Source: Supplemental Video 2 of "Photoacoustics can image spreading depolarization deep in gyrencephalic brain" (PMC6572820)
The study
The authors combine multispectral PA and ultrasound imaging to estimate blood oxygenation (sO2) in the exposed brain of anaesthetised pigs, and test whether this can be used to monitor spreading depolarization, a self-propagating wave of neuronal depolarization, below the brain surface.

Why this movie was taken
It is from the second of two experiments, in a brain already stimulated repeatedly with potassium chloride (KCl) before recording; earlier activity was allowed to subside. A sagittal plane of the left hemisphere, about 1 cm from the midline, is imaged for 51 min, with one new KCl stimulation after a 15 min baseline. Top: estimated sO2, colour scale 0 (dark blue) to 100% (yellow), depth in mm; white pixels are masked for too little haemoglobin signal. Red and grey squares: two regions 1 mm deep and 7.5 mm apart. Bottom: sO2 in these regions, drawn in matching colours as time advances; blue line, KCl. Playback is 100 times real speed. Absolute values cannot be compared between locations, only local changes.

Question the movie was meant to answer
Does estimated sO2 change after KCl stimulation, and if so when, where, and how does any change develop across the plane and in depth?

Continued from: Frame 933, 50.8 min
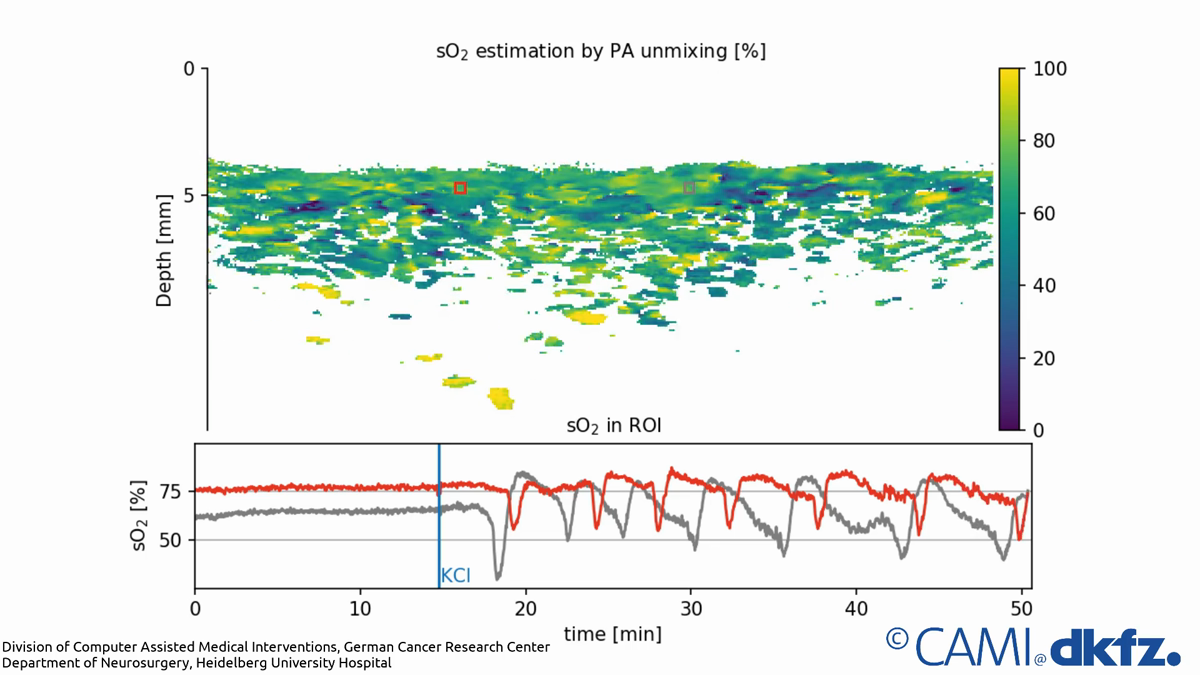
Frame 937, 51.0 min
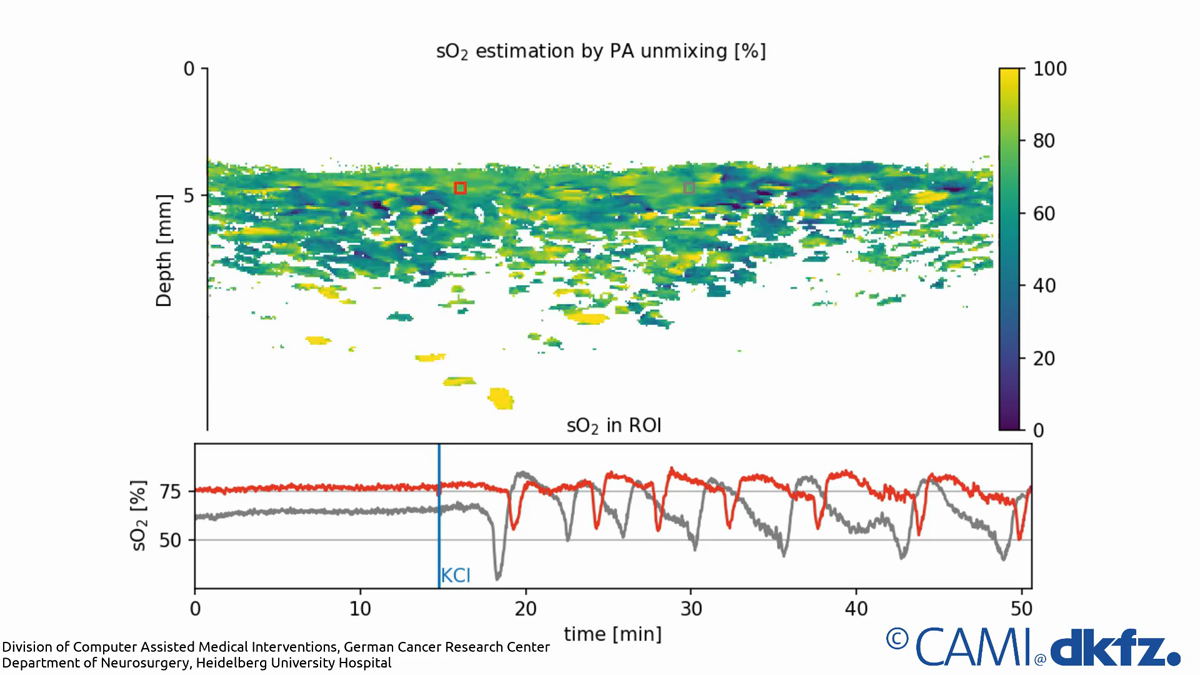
The cortex is refilling with oxygenated blood behind the seventh wave, as supply overtakes the fading cost of ion repumping. The higher-reading site climbs steeply to about 77%, around its original baseline and still rising at the end. The lower-reading site holds near 73%, above its own 65-67%. Whether its vessels are dilated is uncertain: in a parallel total-haemoglobin recording, blood content is slightly raised in the shallow cortex there but about a third below baseline 3.5 mm beneath the surface. Beyond the higher-reading site, shallow cortex reoxygenates and one strongly deoxygenated patch about 1.5 mm down lightens, while another just beside the site persists. Recovery is therefore patchy, perhaps because the front or reperfusion reaches deeper tissue later.

On the source side of the lower-reading site, cortex stays poorly oxygenated. This could be slow reperfusion or the start of an eighth wave, which the recording is too short to show. Reaching baseline here is a moment within a rebound, not rest. Because this brain had earlier KCl exposures, the long series cannot be credited to the last stimulus alone.

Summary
Cortical sO2 reflects the balance between oxygen delivered and oxygen consumed, much of it by Na⁺/K⁺ pumps. For almost 15 min this balance is nearly steady, at about 77% and 65% at the two sites after a small early drift. Less than 2 min after KCl, a deficit emerges about 1.5 mm beyond the lower-reading site and runs outward. That site then falls to about 30% (18.3 min), and the other follows to 56% about a minute later, as expected if a spreading depolarization passes and repumping outpaces supply. sO2 then rebounds, often above baseline.

Six more deficits reach the lower-reading site at about 22.6, 25.9, 30.3, 35.7, 42.8 and 48.9 min, and the other 1–2 min later. Through the fifth wave, each is preceded by an outward front on the far side. Between later waves the first site sags below baseline, probably from hypoperfusion. At 51.0 min the cortex is still rebounding. Arteriolar dilation is not established: in the companion total-haemoglobin recording, blood content falls 6–10% in shallow cortex at the higher-reading site and by a fifth or more 3.5 mm beneath the other. Spreading depolarization is inferred throughout, as no voltage is recorded.

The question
Yes: sO2 changes after KCl, within 2 min near the apparent source and after about 3 min at the nearest monitored site. Seven transient drops go from the lower- to the higher-reading site, with delays equal to an apparent 3.5–8 mm/min, while at least the first five also spread away on the far side at 4–6 mm/min. The flat baseline and first plunge (18.9 min frame) and the completed traces (51.0 min) show the drops; the 30.2 and 39.9 min frames show low sO2 between or around the sites.

Depth is answered partly: beneath the lower-reading site the deficits are readable to about 3.3 mm below the surface, from the second wave on up to 0.8 min after the shallow ones, but deeper signal is patchy and biased by overlying blood. KCl as sole cause is unproven: there was earlier exposure and no sham application. In the authors' other recording, one KCl stimulus gave a single wave, so the series is not a fixed response.

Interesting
1. Outward and inward passages alternate around the lower-reading site, 1.3–2.9 min apart. One source may reach the two sides by paths of different length, or a wave may circle it, as described in other folded brains [PMC7393358] (sure of the order, unsure of the cause). Surface optical imaging with electrode arrays would decide.

2. The delay between sites is 1 min for the first wave, about 2 min for the next four and 1 min again for the last two. Refractoriness is not needed for the last change: these two waves enter between the sites, and beyond the higher-reading site the sixth is no faster than the four before it (moderately sure). Paired KCl stimuli at set intervals, with the whole path mapped, would test it.

3. A patch 3.5 mm down, beyond the higher-reading site, is low from 0.0 min, reads higher whenever shallow blood above it deoxygenates, and darkens when that blood recovers. This mirror image favours a vein with a biased estimate over a deep wave (moderately sure). Depth electrodes and modelling of light through the overlying blood would decide.

